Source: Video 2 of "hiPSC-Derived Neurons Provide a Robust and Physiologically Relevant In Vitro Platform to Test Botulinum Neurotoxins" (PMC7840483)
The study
The authors compare four neuron types derived from human induced pluripotent stem cells as test systems for botulinum neurotoxins, and characterise the motor neurons further, alone and with human myotubes.

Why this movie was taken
It appears to belong to the functional tests of motor neurons cultured alone. Commercial iCell Motor Neurons were grown in 96-well plates for 28 days and loaded with the calcium dye Cal520-AM (brighter when calcium rises). A plate reader (FDSS 6000) images whole wells: each disc is one well, not a cell; 8 columns by 6 rows are visible. The methods give 10 min recordings at 700 ms intervals, which fits the 859 frames. Recordings were made at baseline and after adding medium, 0.1% DMSO (vehicle) or 1 µM tetrodotoxin (sodium channel blocker). Which condition this file shows, and which wells got what, is not stated; the identification is inferred from the frames. No scale is given.

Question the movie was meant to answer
Does the calcium signal in each well change over time, and if so, with what pattern within and between wells?

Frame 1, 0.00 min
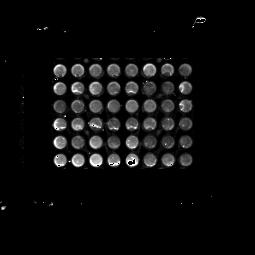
Each well holds a separate culture of human stem-cell-derived motor neurons, 28 days old, whose axons and dendrites have probably knitted into a synaptically connected sheet. When such neurons fire, sodium channels carry the spike, the depolarisation opens voltage-gated calcium channels, and calcium floods the soma and neurites; pumps and exchangers then clear it over seconds. Cal520 brightens with that calcium, so a whole-well reading sums a great many cells. Scattered, unsynchronised firing would average into a nearly steady glow, whereas network bursts would make a well flash as a unit. A microscope movie from the same study shows what to expect: clusters of these neurons, joined by neurites, brighten together across the field, and no further flash follows once tetrodotoxin is added. The recording asks whether wells flash, how regularly, and whether each keeps its own rhythm, as physically isolated cultures should. This file's treatment is unknown.

At this moment every well is loaded and fluorescent, but one frame cannot separate resting from firing cultures. Brightness differs two- to threefold between wells, which probably reflects cell number and dye uptake as much as calcium. Several sheets are uneven: bright crescents with a darker margin beyond them suggest neurons that have clumped, or a sheet that has pulled back from the well edge, and small bright spots may be cell aggregates. Black patches inside the brightest wells are probably detector saturation, not cell-free gaps.

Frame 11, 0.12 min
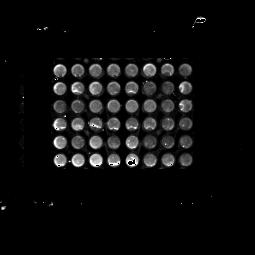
Neurons in at least one well have just fired together. In the fourth well of the fourth row, Cal520 is steady for the first few seconds, rises by about half across nearly the whole sheet within 1.4 s, one sampling step, and has lost roughly half of that gain 1.4 s later. That fast rise and slower fall fit a network burst: recurrent excitation probably recruits most cells almost at once, calcium enters through voltage-gated channels, then pumps and exchangers clear it. The clumped band along the edge was already bright, so the extra signal shows best in the dimmer sheet above it.

The wells around it do not flash with it, which argues against a lamp change or plate-wide disturbance. The well directly above brightens by about 15% only as this one fades, in a burst of its own. The second wells of the first and third rows dim by about a tenth over the first 3 s while other wells hold level or creep upward, so they are probably clearing calcium from bursts that began before the recording. Spike-driven activity is therefore likely intact in the flashing well, making effective tetrodotoxin block there unlikely.

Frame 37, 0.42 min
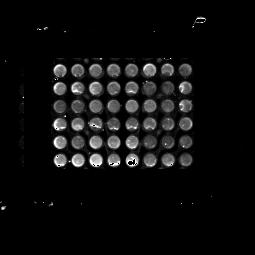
Many wells now take their turns, each bursting on its own schedule: thirteen cultures fire within 18 s, eight of them clearly. The third well of the fourth row brightens first and is back near rest within about 6 s. The fifth well of the second row and the third of the third then rise together, and the dim sixth well of the second row flashes 1.4 s later, its Cal520 signal rising by about 60%, the largest relative burst here. The fifth well of the fifth row glows more modestly and fades. At the end, the fourth well of the fifth row and the last of the fourth light up across their sheets in the same step. These two are isolated from each other and their neighbours stay steady, so the match in timing is probably coincidence.

The first well seen to burst has cleared its calcium and shows no second flash over this interval, and the well above it has also dimmed. Such silences are many times longer than the flashes. In other neuronal networks, depleted transmitter stores and slow afterhyperpolarising potassium currents hold off the next burst, and the same may apply here. The remaining wells stay steady, which could mean long pauses or unsynchronised firing.

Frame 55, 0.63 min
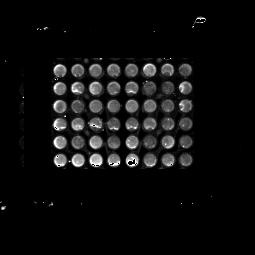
The motor neurons in the two wells that had just fired clear their calcium, then other cultures burst. In the fourth well of the fifth row and the last well of the fourth row, most of the extra Cal520 signal is gone within about 2 s, and both sheets are near rest by about 4 s. That speed fits pumps and exchangers removing calcium once firing has stopped.

Only modest bursts come next: the seventh well of the first row brightens after about 6 s, then the seventh of the fourth row and the sixth of the bottom row together. At the end, the first well of the third row and the seventh of the fifth row flash strongly, each rising within 1.4 s. They lie far apart with quiet wells between them, so a shared signal is unlikely and chance remains the best explanation for this second paired onset. In the first of these the burst is lopsided: Cal520 rises about three times as much along one side near the rim as in the centre, so the responding neurons may be denser there, or the optics may favour that edge. In the latter well, the sheet lights up nearly evenly. Its bright clump brightens too but lies close to the detector ceiling, so its own response cannot be judged.

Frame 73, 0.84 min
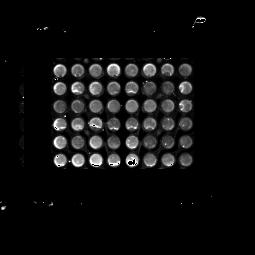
Networks now fire a second time while others join: nine cultures burst within 13 s. The third well of the fourth row, which burst earlier, brightens again across its sheet after about 41 s. Its neurons have evidently recovered enough to recruit one another again, perhaps as transmitter stores refill and afterhyperpolarising currents decay. The second well of the third row, which was dimming when the recording opened, flashes by nearly half after a similar pause of at least 40 s. One interval each cannot show whether a rhythm is regular.

The two wells that were bursting lose most of their Cal520 signal within about 2 s; the first well of the third row keeps dimming for several seconds, as expected if calcium removal slows near rest. The fifth well of the first row and the seventh of the second then rise by about 30% together, followed by the first of the fourth row and the last of the second, so burst size or calcium handling differs between cultures. In the first of the fourth row, a black crescent comes and goes with the flash, supporting detector saturation. The fourth well of the first row flashes at the end, with the repeat burst. Onsets spread over many positions fit separate networks recruiting themselves.

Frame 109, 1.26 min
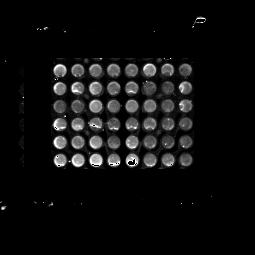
Motor neurons in eleven cultures burst within 25 s, each event short beside the silences around it. The two wells bursting at the start, including the repeat burster, clear their calcium to near rest within about 4 s. The sixth well of the third row then brightens modestly, and the last well of that row follows with a stronger flash. There Cal520 rises across the previously dim sheet, almost hiding the brighter clumps at its edge, so most of the network was probably recruited; it too is near rest about 4 s later.

Just after it, the second well of the first row, which was fading at the start of the recording, flashes by about a third. The sixth well of the bottom row then repeats modestly after 36 s, the shortest clear pause so far. Near the end, the second and sixth wells of the fifth row light up together, each by about a third, and 1.4 s later the third well of the third row matches them, about a minute after its previous burst. Such clusters can arise by chance when many independent cultures burst; steady wells between them argue against a common trigger, without excluding one.

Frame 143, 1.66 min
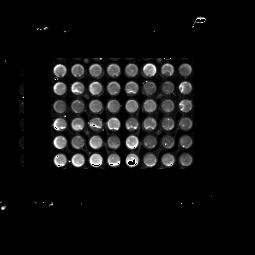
Burst follows burst in fourteen cultures within 24 s, and two networks that fired more than a minute ago fire again at the end. The fourth well of the fourth row, the first seen to flash, brightens across its sheet after about 94 s of rest. The fifth well of the fifth row repeats after about 81 s, more strongly than its earlier glow, and a black speck appears in it, as expected if the detector saturates. Burst size may therefore vary within one culture, unless the earlier flash was caught off its peak. The sixth well of the first row also brightens.

Before this, the three cultures that were bursting cleared their calcium, and others took over: the last well of the fifth row, the fifth of the fourth, then the fifth and fourth of the second. The fourth well of the fifth row and the last of the fourth, which lit up together earlier, do so again after 69 s. Similar recovery times would bring two independent cultures back together once, but the repeat leaves a weak shared influence possible. The third well of the fourth row shows no third flash at its earlier 41 s spacing, so its pauses are irregular.

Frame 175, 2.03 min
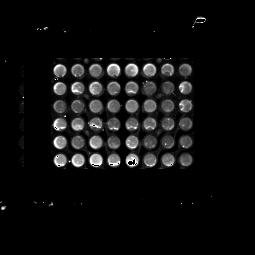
Two neighbouring motor neuron networks that fired within seconds of each other more than a minute ago now burst together: Cal520 rises across the fourth and fifth wells of the first row within 1.4 s, by 44% and 56%. The fifth well glows more strongly than in the flash noted before, again suggesting variable burst size. Similar recovery times, here 71 and 75 s, could bring two independent cultures back together, but a repeated pairing weakens chance alone as the explanation and keeps a local shared influence possible. The quiet wells around them argue against a plate-wide trigger.

Earlier, the three bursting cultures cleared most of their extra calcium within about 3 s, and three strong bursts followed in quick succession: the seventh well of the fifth row after 74 s, the first of the third row after 77 s, and the last of the third row after 57 s. In the first well of the third row, Cal520 again rises far more along one side of the rim than in the centre, and the centre never catches up, so the pattern is not a wave caught partway. Repeat intervals now range from about 36 to 94 s.

Resting fluorescence has crept up by about an eighth in all wells over these two minutes. Marks outside the wells brighten alike, so illumination settling is a likelier cause than rising calcium.

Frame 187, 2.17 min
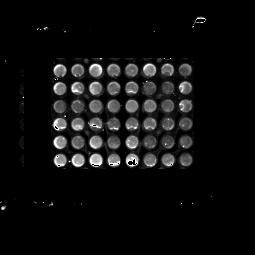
The motor neurons in the paired fourth and fifth wells of the first row lose most of their extra Cal520 signal within about 1.5 s, so their firing has probably ended and calcium removal now dominates. Six other networks then burst within 6 s: the seventh well of the third row and the second of the fifth row first, next the last of the second row and the fifth of the fourth, and finally the first of the fourth row and the third of the first. Their staggered onsets in scattered wells fit independent recruitment and give little support to a shared trigger.

The second well of the fifth row, which rises by about half, fires again after 52 s, the fifth of the fourth row after 45 s, and the first of the fourth row after 82 s; in the latter, detector saturation enlarges the black crescent again. The third well of the first row rises by 45% in its first burst of the recording, after more than two minutes of quiet.

Several modest flashes rise and largely fade within about 3 s, suggesting brief firing or recruitment of only part of the sheet. In the seventh well of the third row, for instance, the gain is strongest on one side.

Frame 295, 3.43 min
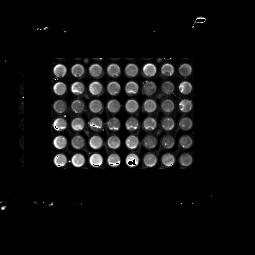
Individual motor neuron networks keep bursting and recovering separately, and far from sparsely: 32 cultures fire about 40 bursts in these 75 s. The third well of the first row clears its calcium within seconds. The second wells of the first and third rows then flash by about 40%, and the fourth well of the fifth row fires twice, about 55 s apart, its second burst lighting the sheet as the interval ends. The sixth well of the fifth row rises by about half midway through.

The fourth well of the first row fires 46 s after its last burst, but its former partner, the fifth, stays near rest and fires some 32 s later. The fourth well of the fifth row and the last of the fourth, which had also coincided twice, now fire apart. Both separations weaken the idea of a shared influence: independent cultures with similar pauses would meet for a while and drift apart like this.

The first well of the third row repeats after 66 s, near its earlier 77 s, suggesting a fairly regular recovery. Cal520 is again several times stronger on one side near the rim, in the same step in which the centre rises, so the periphery holds more responding neurons, or is seen better, rather than visibly leading the burst.

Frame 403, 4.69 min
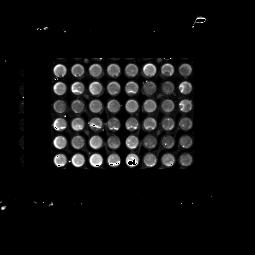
The motor neuron networks keep alternating short bursts with longer recovery, and 37 cultures fire within these 75 s. The fourth well of the fifth row, glowing at the start, clears most of its extra calcium within a few seconds and fires again 20 s after its burst. The fourth well of the fourth row, the first seen to burst, fires about 13 s in, after two minutes of rest, and again 55 s later: Cal520 rises across the sheet above its bright clumped band and is near rest within about 4 s each time. Recovery therefore varies widely within this culture.

The strongest relative gains are in dim wells. The second well of the third row rises by over three quarters, the seventh of the fifth row by 86%, and the sixth of the second row and second of the fifth by more than half. The last well of the fourth row fires twice, 36 s apart, each time by about half. Firing has not slowed. Resting signals have stopped creeping upward and stay level, so calcium handling and dye retention appear stable, and the repeated bursting still argues against tetrodotoxin block in these wells.

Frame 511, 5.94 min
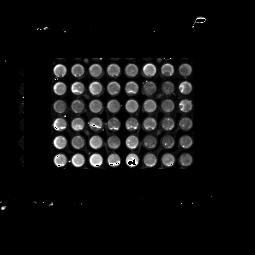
The motor neurons still fire in brief network bursts past the middle of the recording, without resting calcium building up: 41 cultures burst within these 75 s. About 11 s in, the fifth well of the first row brightens by nearly half, with the third well of the fourth row and, more modestly, the first of the fifth row, where the saturation patch enlarges. The sixth well of the second row and the second of the third then flash strongly, one step apart, and the fourth well of the fourth row rises by about 70% near the end, after 75 s of rest.

The last well of the fourth row shows how recovery may set burst size. About 38 s in, after 67 s of rest, Cal520 rises by half across its sheet, nearly hiding its clump; only 27 s later it fires again, by about 30%. Transmitter stores that are only partly refilled would give such a smaller burst, though a single pair cannot establish it. Its neighbours stay quiet at both times, favouring recruitment within one isolated culture.

The last well of the fifth row fires at the end, about 50 s after its previous burst, and is already fading. Continued firing suggests the networks are neither exhausted nor progressively blocked.

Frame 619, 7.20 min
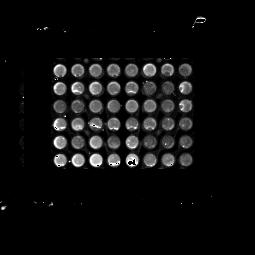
The motor neurons keep up their pattern of short network bursts and longer recovery, with 39 cultures firing in these 75 s. The first well of the third row brightens about 3 s in and again a minute later, both times far more along one side of its rim, and each time it is near rest within about 4 s. Its pauses, now 42 and 60 s beside the earlier 66 and 77 s, show a loose rather than strict rhythm. The same part of the sheet responds each time, which fits a fixed difference in cell density, connection or optics rather than a wave that starts at random places.

The last well of the fourth row fires once, by almost 60%, after 82 s, its longest rest and largest burst so far; this again fits fuller recovery giving stronger recruitment. The seventh well of the fifth row fires twice, 35 s apart, with almost equal strength, so the relation is not strict. As the interval ends, Cal520 rises across the sheet of the fourth well of the fourth row, 82 s after its last burst, while its already bright clumped band changes little.

The last well of the fifth row has cleared its burst within a few seconds. Resting levels remain steady, giving no sign of calcium overload.

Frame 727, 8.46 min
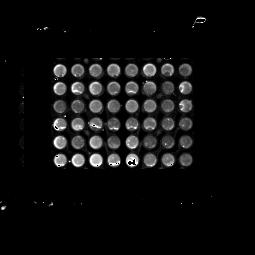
Some motor neuron networks now fire at shorter intervals, so recovery time is not fixed even within one culture. The fourth well of the fourth row, which until now rested for about 55 to 120 s between bursts, fires 17 s after its last one and again 28 s later, with peaks of about half above rest. The second well of the third row flashes by 86%, fires again only 17 s later by about half, and then by nearly three quarters after another 36 s: the shortest pause again precedes the smallest of these bursts.

About 25 s in, Cal520 rises across the fourth and last wells of the second row together, both repeat bursters, after very different pauses of 27 and 70 s. The wells between them stay quiet, so their shared timing is probably chance. At the end, the dim sixth well of the second row brightens, mostly in the sheet away from its bright specks, and the fourth well of the first row begins to brighten.

In the first well of the fourth row, the saturation crescent enlarges with a burst about a minute in, some 92 s after the one before. Spiking clearly persists in these cultures, making effective tetrodotoxin block there unlikely.

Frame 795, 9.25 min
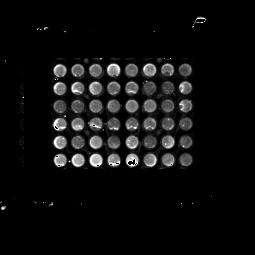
Motor neuron networks are still bursting and recovering near the end of the recording, 33 of them within 48 s. At once, the fourth and fifth wells of the first row peak together, the fifth by about 60%. The fourth was already part-way up one step earlier, so its modest 26% peak was probably caught off its maximum. The pairing recurs, but when the fourth fires again at the end, 46 s later and by 46%, the fifth stays near rest, so they are not locked together.

The sixth well of the second row clears its calcium within about 8 s. About 15 s in, the fourth well of that row fires 66 s after its last burst, with the seventh of the first row. A notch in the latter's sheet stays dark as Cal520 rises around it, so that area probably lacks neurons. The last wells of the fourth and third rows and the second of the fifth follow strongly. The fourth well of the fourth row fires twice, only 14 s apart.

At the end, the seventh well of the fifth row flashes by 93%, the largest relative rise in that well, after 85 s of rest. Its clump brightens too but is near the detector ceiling. The sixth of the bottom row brightens modestly.

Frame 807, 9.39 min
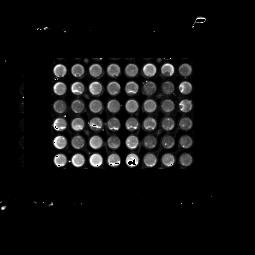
The motor neuron networks again move quickly from firing to recovery. The fourth well of the first row and the seventh of the fifth row lose most of their extra Cal520 signal within about 1.5 s, as pumps and exchangers outpace calcium entry, and the sixth of the bottom row settles too.

The fourth well of the fourth row then fires only 25 s after its last burst, keeping the faster pace it has recently taken up. Its sheet goes from rest to about half above rest within 1.4 s, and roughly three quarters of the gain is gone 1.4 s later. Such a brief event suggests nearly simultaneous recruitment and a short spike volley.

At the end, the seventh well of the first row bursts again after about 41 s. Its notch stays dark, supporting the idea that neurons are absent there. The bright first well of the fifth row rises by about 7%, with a saturation speck, in one of its small, infrequent bursts. Quiet neighbours again favour separate rhythms.

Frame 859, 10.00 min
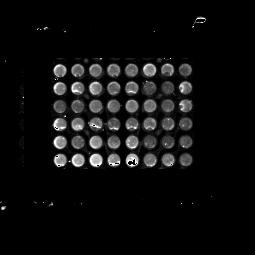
The motor neuron networks end the recording as they began, with brief bursts separated by longer recovery; 29 cultures fire in these last 36 s. The seventh well of the first row clears its calcium within about 7 s. By then Cal520 has risen across the third wells of the first and fourth rows, and the last well of the fourth row and second of the fifth follow. The fourth well of the fourth row rises by about 60% after a 21 s pause, so this culture can burst strongly at short intervals. The second and fifth wells of the first row then fire together, without the fourth.

About 28 s in, the second well of the third row flashes by more than half, as do, less strongly, the first of the first row and the sixth of the second. The fourth well of the fifth row fires just before the last frame and is already fading.

Over the whole recording, bursting is synchronous within wells and variable in size and interval. Coincidences between wells, including neighbours, are no more frequent than independent rhythms would give, so the pairings seen earlier need no coupling. Resting signals have stayed level since the early creep. Persistent firing makes effective tetrodotoxin block unlikely in the active wells, but baseline, medium and vehicle cannot be told apart.

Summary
Each well is an isolated culture of 28-day-old human motor neurons, probably connected by synapses. When a network fires, recurrent excitation probably recruits most cells, calcium enters through voltage-gated channels and Cal520 brightens across much of the sheet. In rodent spinal cord cultures, blocking AMPA receptors abolishes such network bursts (PMC7198714). Pumps and exchangers then clear the calcium.

From 0.09 min, when the fourth well of the fourth row flashed, networks burst in turn without pause. In strong bursts, calcium rose within one 1.4 s step; about 70% of the gain was gone 1.4 s later and about 90% within 3 to 4 s. About 40 of the 48 wells burst clearly, nearly all of them by 2.17 min, typically about once a minute, with single pauses from about 14 s to over two minutes. Transmitter refilling or decaying afterhyperpolarising currents may set these pauses. Firing did not slow by 10.00 min. Resting fluorescence rose by about an eighth over the first two minutes in all wells, silent ones included, and in marks outside the wells, so probably from illumination settling; it then stayed level, with no sign of calcium overload, progressive block or exhaustion.

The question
Yes: the signal changes over time in most wells, as brief flashes shared across much of a sheet and separated by longer rests. At 0.84 min the fourth well of the first row and third of the fourth row are bright; at 2.17 min the third of the first row; at 7.20 min the fourth of the fourth row is fading. Each is near rest at 10.00 min. The rhythms are loose, not clock-like, and near-simultaneous bursts in different wells, neighbours included, occur only as often as chance predicts, so the wells behave independently.

About eight wells show few or no clear flashes, mainly the first five of the bottom row. Most are very bright, so small changes could be hidden. Tetrodotoxin block is unlikely in the active wells: in another movie of the same study these neurons stop flashing once it is added. It cannot be excluded in the quiet wells, and baseline, medium and vehicle cannot be separated.

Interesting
1. Larger bursts tend to follow longer pauses. In most wells burst size rises with the preceding rest, from about 0.9 of a well's typical burst after less than 40 s to about 1.1 after 60 to 80 s, whereas size does not predict the rest that follows. This fits incomplete recovery, such as partly refilled transmitter stores, limiting the next burst. Confidence is moderate, because the effect is small and 1.4 s sampling can miss peaks: the 26% burst of the fourth well of the first row at 8.48 min was probably caught off its maximum. Full-rate traces with multielectrode recording and glutamate-receptor blockers would test it.

2. The fourth well of the fourth row sped up. It rested 55 to 119 s between bursts until 7.20 min, then 14 to 45 s, with bursts still near half above rest. Excitability or recovery may have shifted in this culture alone. Confidence is high for the change and low for the cause; longer recordings would show whether such switches reverse.

3. The first well of the third row always brightened more on one side near its rim, with its centre gaining about a quarter as much, the most uneven of the active wells. The rim did not visibly lead. Neurons may be denser or better connected there. Confidence is low to moderate, since the favoured side of the response also shifts with position on the plate, pointing to optics or cell settling. Cellular-resolution imaging with cell counts would test it.

